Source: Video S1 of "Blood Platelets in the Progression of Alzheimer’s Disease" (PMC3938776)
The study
The authors expose human and mouse platelets to synthetic amyloid-beta peptide and test how this affects platelet behaviour in culture, under flow and in living mice.

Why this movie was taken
It is the control recording of the in vivo experiment, with no amyloid-beta pre-treatment. Platelets from donor mice were labelled with a green fluorescent dye (carboxyfluorescein ester, called DCF; shown here in grey) and injected into the jugular vein of an anaesthetised wild-type C57BL/6J mouse. The common carotid artery was exposed and tied off firmly for 5 min to injure it, then filmed by intravital fluorescence video microscopy (20x water-immersion objective). Only the injected donor platelets carry the dye. Single greyscale view. No clock or scale bar is visible in the frames supplied; the frame interval and the exact time after injury are not stated. About half of the file's frames are repeats.

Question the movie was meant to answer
How do untreated labelled platelets behave at the wall of the injured carotid artery, and do any attach to it?

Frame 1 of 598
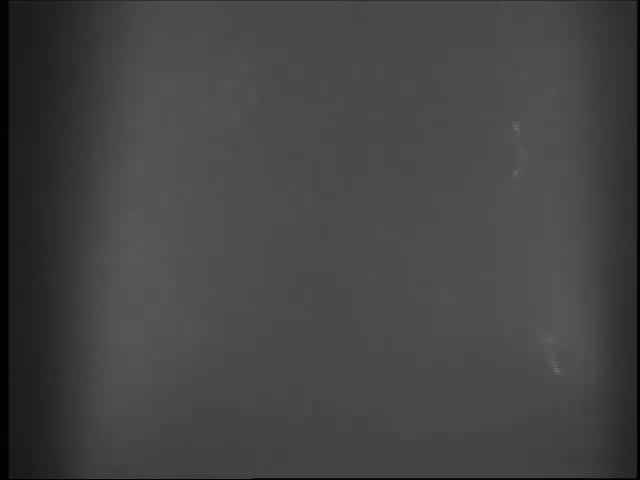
The common carotid artery runs through the field as a wide tube, its lumen lying between two faintly bright lateral margins that are probably wall seen edge-on plus tissue autofluorescence. Intact endothelium normally keeps platelets from sticking, through nitric oxide, prostacyclin and surface CD39, and by hiding the collagen beneath. Tying the artery for 5 min is meant to damage this lining. In other injury models, von Willebrand factor bound to exposed collagen then catches fast-moving platelets through GPIb, the collagen receptor GPVI activates them, and integrins, notably αIIbβ3, hold them firmly. The experiment asks how far untreated platelets go along this path, as the baseline for amyloid-beta-treated ones.

At this moment very few donor platelets can be made out: a small group of DCF-labelled spots and a short streak lie near one wall, and the opposite wall section in the close-up carries no distinct labelled cell. The streak's comb-like edge suggests movement during the video frame, by a platelet or by the pulsing artery. One frame cannot tell whether the compact spots are attached, rolling or passing. No large labelled aggregate is present, but unlabelled host platelets could be on the wall unseen.

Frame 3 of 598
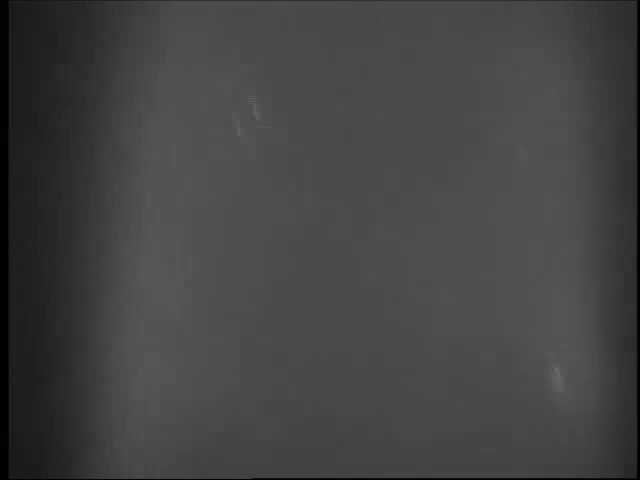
The artery narrows here, probably by elastic recoil as pressure falls within a heartbeat. One margin moves clearly inward while the opposite one shifts only slightly, also inward, at least along its upper part. Breathing would more likely carry both the same way, though it may add to the uneven movement.

One DCF-labelled streak remains near the same wall, slightly displaced and brighter. Platelets carried freely in carotid flow would normally leave such a field between video frames, so this one may be tethered or attached and moving with the wall. A slow roller, or a new platelet at nearly the same place, is also possible.

Upstream or downstream of it, the two compact spots are no longer distinct, while two short streaks sharpen near the opposite wall, where faint marks were already present. Wall movement may have changed which platelets lie in focus, so this need not mean detachment there and fresh capture here. No labelled aggregate has formed.

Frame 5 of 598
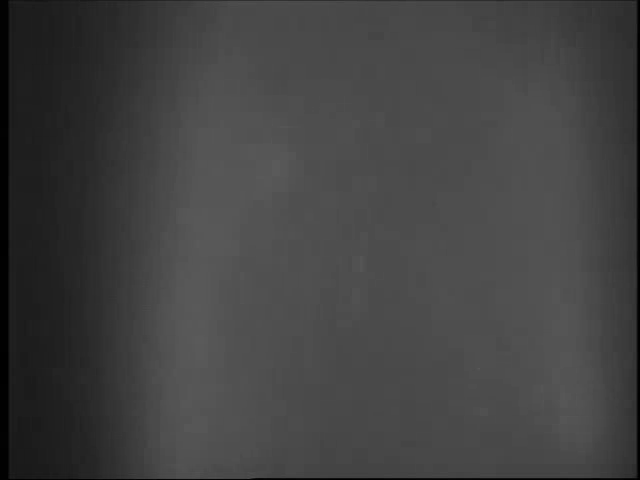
The artery is still narrowing: the margin that led has come further inward, while the opposite one hardly moves. The labelled sites near both walls also drift the same way along the vessel by similar small amounts, and the one near the leading margin moves inward with it. That shared movement fits platelets attached to, or tethered at, a moving wall better than independent rollers or cells in free carotid flow, though a few video frames cannot prove firm adhesion. It also shows that the wall slides lengthwise as it comes in, probably through pulse-driven axial stretch or breathing acting together with elastic recoil.

Both sites fade from sharp streaks to diffuse patches, probably because the wall leaves focus, so this is not evidence of detachment. Fainter spots appear near the vessel midline. They may be platelets on the near or far wall coming into focus, or passing cells. No labelled thrombus is visible.

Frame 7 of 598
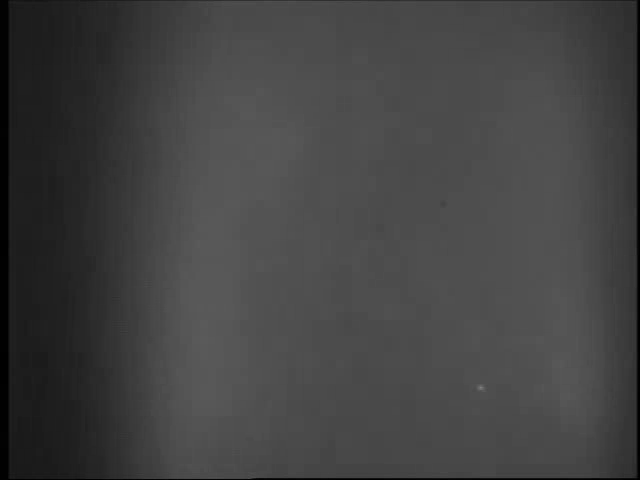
The donor platelets still show only sparse, isolated contact with the artery, and the clearest candidate is now a single compact DCF-labelled spot set in from the margin opposite the earlier leading one. It was a blurred smear a moment before and sharpens almost in place, within a few of its own widths. That fits one platelet, or a very small cluster, held on the near or far wall and becoming crisp as the tissue slows or returns to focus. A platelet just captured there, perhaps through GPIb and von Willebrand factor, would look the same. The bright site seen earlier beside that margin is still present as a diffuse patch, so the compact spot is probably a different cell at another depth.

The artery's inward-moving margin has come to rest, while the opposite margin stays nearly put. The vessel is now about a tenth narrower than at the start, which a sideways shift of the whole artery would not give. Elastic recoil between pulses therefore remains the likelier cause, with breathing or tilt of the vessel possibly adding to it.

The midline spots vanish, leaving attachment there unsupported, though defocus could hide them. No labelled thrombus is visible.

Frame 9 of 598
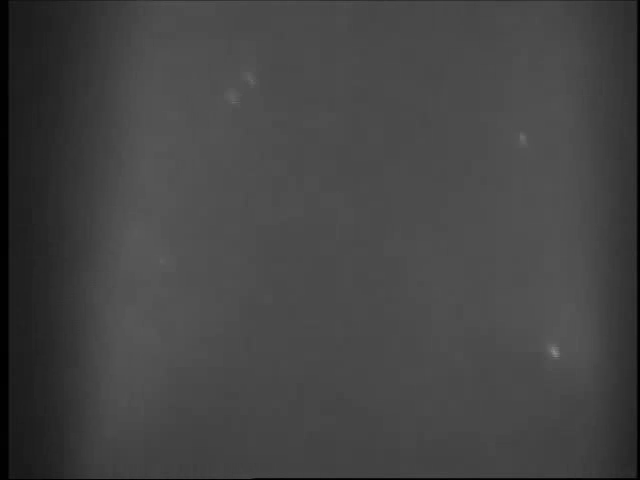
The artery springs back outward, and several donor platelets become visible along both walls. The margin that had moved inward retreats abruptly to nearly its starting place, while the opposite one stays nearly put, so the vessel regains its width. That fits pulse-driven distension of an elastic wall, with breathing and shifting focus possibly contributing.

A pair of DCF-labelled spots and a fainter one now lie near the returning margin, with two more near the opposite margin. This matches the earlier distribution: two short streaks on one side, and a small group plus a bright streak on the other. Attached platelets carried in and out of focus by a cyclically moving wall would explain it better than simultaneous new capture at several sites. The compact spot seen a moment before is gone from its place. It is probably not the brightest spot seen now, which lies closer to the margin and had shown there as a diffuse patch while the compact spot was sharp. Instead the wall's return has probably taken that deeper or shallower platelet out of focus. The labelled platelets remain scattered, with no visible labelled thrombus.

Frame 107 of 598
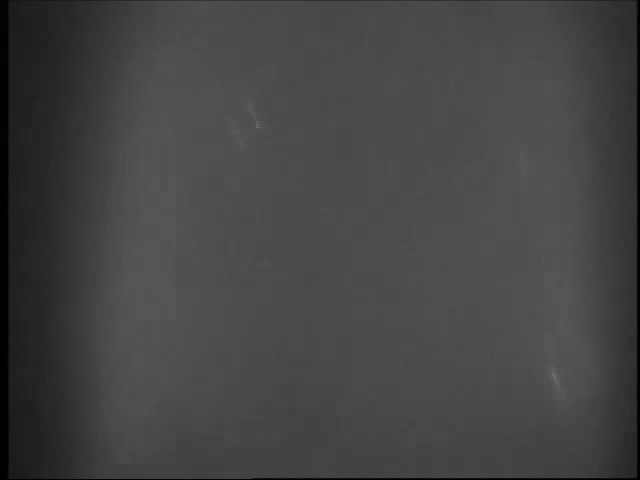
Donor platelets are still holding on to the artery after many cycles of wall motion, which is the strongest evidence so far for firm adhesion. The DCF-labelled pair on one side and the two single platelets on the other keep nearly the same arrangement they had at frame 9. All have shifted the same way along the vessel, and their streaks fit wall movement during the video frame. Rolling cells would have spread apart or left.

Two weaker sites belong to this held set. The fainter spot beside the pair's wall reappears at the same offset from the pair nearly every time the pair is sharp. The compact spot of frame 7 comes back repeatedly in the same part of the vessel when the artery moves inward and the other sites blur, so it too is probably attached, but at another depth. That makes about six held sites, and fresh capture at frame 7 now looks unlikely.

Longer axial streaks crossed briefly near the midline, probably platelets carried past or rolling. Faint labelled patches lasted a few cycles outside the pair and were then lost, which could be short-lived tethering. Integrin bonds, probably αIIbβ3 among them, would explain the lasting hold. No labelled cluster grows, so recruitment of donor platelets is weak here; unlabelled host platelets could still be accumulating.

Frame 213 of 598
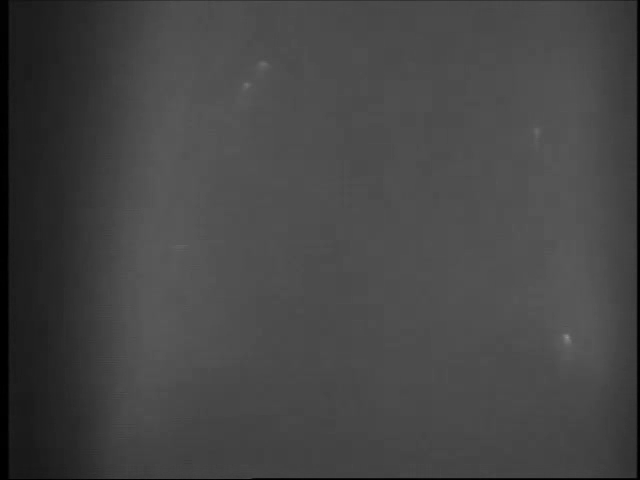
The artery swings sideways part-way through this interval, and the donor platelets go with it. Around frames 155–195 the whole vessel is displaced by roughly an eighth of its width and then mostly settles back, while its rhythmic motion continues. The DCF-labelled pair, the two singles beside the opposite wall and the fainter fifth site near the pair's wall all shift together and keep their spacing. Cells rolling along the lining would not keep such an arrangement, so this is an unplanned test of firm attachment, and all five pass it. A deeper breath or a movement of the mouse or stage could have caused the swing.

The fifth site is present whenever the pair is sharp, so it is another attached platelet, dim perhaps because it sits at a different depth or carries less dye. The deeper site inside the opposite margin also keeps returning when the artery moves inward, displaced by about as much as the rest.

None of these sites has visibly grown. In growing thrombi, ADP and thromboxane A2 from activated platelets draw in others. Here the signal is perhaps too weak, or fast flow dilutes it; because donor cells are only part of the circulating pool, unseen host platelets may still be joining.

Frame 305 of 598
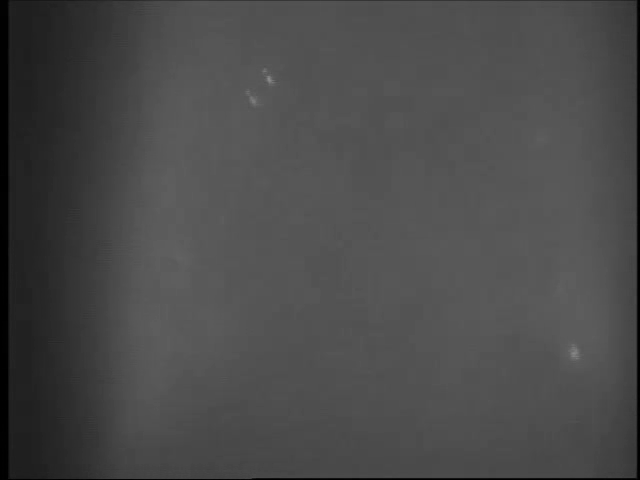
Firm adhesion holds at all the established donor-platelet sites. The DCF-labelled pair keeps its spacing and orientation, and the brightest single beside the opposite wall has shifted with it by nearly the same amount, so wall movement rather than rolling carries them. Each member of the pair looks doubled along the same direction, which fits motion during the video frame better than a new platelet joining both.

The other single on that opposite wall is now at most a faint patch, but it was distinct in most outward phases of this interval, including the one just before this. It has therefore probably slipped out of focus, with its bonds intact. The fifth site near the pair's wall is also present throughout.

When the artery last shifted inward, two spots appeared inside the opposite margin. One lies where the deeper attached platelet returns cycle after cycle. The other was a streak the moment before and is gone the moment after, so it is probably a platelet passing, or stopping very briefly. A further spot rode beside the pair for a few frames around frame 230 and was not there a cycle later, another probable short-lived tether. Adhesion remains scattered, without a visible labelled thrombus.

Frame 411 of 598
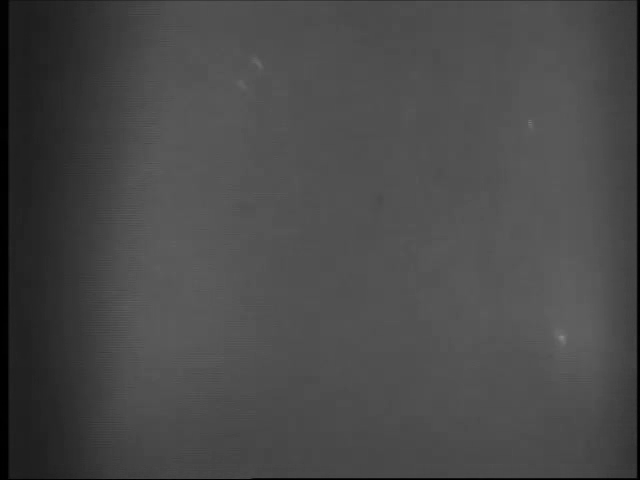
The donor-platelet sites are all still firmly attached, including the second single. It has sharpened again from a faint patch to a small distinct spot, as it has done in most outward phases of this interval, while the DCF-labelled pair, this single and the brighter one have all shifted by almost the same amount. Loss of focus therefore explains its fading better than loosening integrin bonds. The fifth site near the pair's wall is also there each time the pair is sharp.

The pair blurs and returns with the same spacing as the artery moves. During the latest blur, axial streaks appear briefly inside the pair's wall and change position while the pair's diffuse patch hardly moves, so they are probably platelets passing or rolling rather than held. Other bright cells crossed the lumen view around frames 340–344 and moved along the vessel from frame to frame before vanishing.

The deeper site inside the opposite margin continues to sharpen in many inward phases, which strengthens the case for an attached platelet at another depth. No labelled site grows and no lasting new one appears, so adhesion still brings no visible donor-platelet recruitment.

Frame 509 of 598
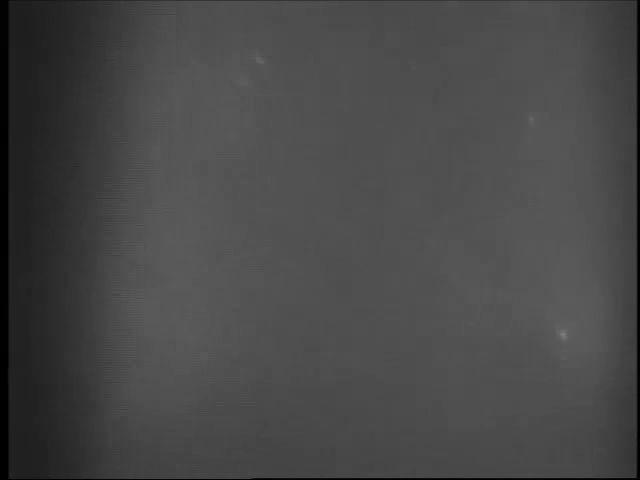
The injured artery has caught and kept another donor platelet. By frame 421 a small, dim DCF-labelled spot sits just beyond the pair, in line with it and a little farther from the wall, where nothing was detectable in the many sharp views before. It then returns at the same offset from the pair in most later sharp views of this interval. A passing or rolling cell would not keep that spacing, and a lasting change of focus is unlikely because the other sites look much as before. GPIb probably slowed it and integrins then held it, although the moment of arrest is hidden in a blurred phase. Its closeness to the pair may mean local signalling or simply the same adhesive patch of wall.

The pair, both singles, the fifth site and the deeper site all persist with their spacing preserved and no visible growth. The second single is distinct mainly as the artery swings outward, which again favours focus over loosening.

Other platelets stop only briefly: bright spots near the pair around frames 436–439 and 461–463, and one near the midline at frames 473–475, stay for a few frames and are gone by the next cycle. Most contacts thus seem too weak to last, and only small patches of wall hold cells, although unlabelled host cells remain invisible.

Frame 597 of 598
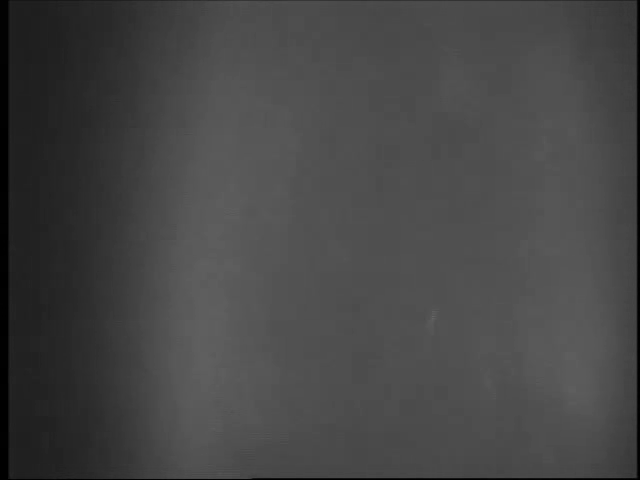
The injured artery keeps its long-lived donor platelets to the end and may have just caught more. The DCF-labelled pair, both singles, the fifth site, the deeper site and the dim platelet captured beyond the pair all return with their spacing preserved, although the second single and the dim one fade at times with focus.

Shorter contacts come and go around them. A diffuse spot lay just outside the pair from about frame 517 to 542, moving with it through several wall cycles, and then was lost. A very bright spot near the midline stayed almost in place through frames 571–575 and was missing in the next sharp view. Both fit tethering that failed to become firm, though the wall may simply have carried them out of focus.

In the last outward phase, a further bright spot appears abruptly between the walls, level with the upper end of the pair. It was absent a moment earlier, when the pair was already sharp, then shifts with the other sites and blurs with them. In the inward phases on either side, a second new spot keeps constant spacing from the deeper site and is seen again at frame 597. Both fit fresh capture, probably through GPIb and then integrins, but are followed too briefly to prove firm adhesion.

Thus a few untreated platelets adhere stably, without forming a visible labelled thrombus; host platelets remain unseen.

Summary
Healthy endothelium repels platelets. In this ligation model, tying the carotid strips the endothelium and bares the matrix, and DCF-labelled platelets attach there (PMC3720811). Work in other models shows von Willebrand factor and GPIb slowing platelets, GPVI activating them and integrins such as αIIbβ3 securing them. Here, the artery moves rhythmically throughout, carrying attached donor platelets along and in and out of focus. One margin comes in and springs back about every eight file frames, narrowing the vessel by up to about a tenth, while the sites slide along the vessel at a slower beat of about every ten or eleven. Two rhythms fit pulse plus breathing, but neither was recorded.

A pair near one wall and two singles near the other are already present by frame 9, with a dimmer fifth site beside the pair's wall and a sixth that sharpens only when the artery moves inward. They keep their arrangement to the end, even when the whole vessel swings sideways around frames 155–195. Between about frames 413 and 421 a new dim platelet attaches beyond the pair and stays. Many other labelled cells pass, roll or stop for only a few frames. Around frames 589–597 two further spots appear and hold briefly, possibly new captures. No site visibly grows and no labelled thrombus forms.

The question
Yes, a few untreated platelets attach: about six lasting sites from early on, and one added during the recording. Most other labelled cells appear only briefly and seem to pass, roll or tether for a moment. Frames 10, 132, 240, 411 and 562 show lasting attachment well, because separate sites keep their spacing while moving with the wall; frames 411 and 421 bracket the new arrest. The movie answers the question well for donor platelets: lasting adhesion with very little recruitment and no visible labelled thrombus. The first sites attached before filming or at its very start, and rolling is poorly resolved. Unlabelled host platelets are invisible and the extent of injury is unknown. In the companion recording with amyloid-beta, more labelled spots are in focus at once and their number rises, while here it stays at about three or four; one artery each cannot establish the effect.

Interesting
1. Held platelets do not become visible centres of growth, yet the one clear new capture lies beside the pair. Local ADP and thromboxane may act weakly there, or that patch of wall may simply be stickier; host platelets may also be joining unseen. I am confident that no donor growth occurs, but unsure why. Label host platelets with anti-GPIX, add a P-selectin or calcium reporter, and compare P2Y12 blockade.

2. Some sites are visible only when the wall moves inward. The compact spot of frame 7 returns in the same place, relative to the vessel, in more than half of the wall cycles, so it is probably a held platelet at another depth, and adhesion is undercounted in any single frame. My confidence is fairly high for this site, but low for others seen only briefly. Phase-gated confocal imaging, synchronised to ECG and breathing, would test it.

3. The kymograph darkens around frames 155–195 because the whole artery shifts sideways by about an eighth of its width, taking both margins and every attached platelet with it, and then mostly returns. Dimmer illumination or refocusing alone would not do this. A deep breath, a twitch or a stage movement are all possible, and I cannot choose between them. Simultaneous breathing and blood pressure recordings would.

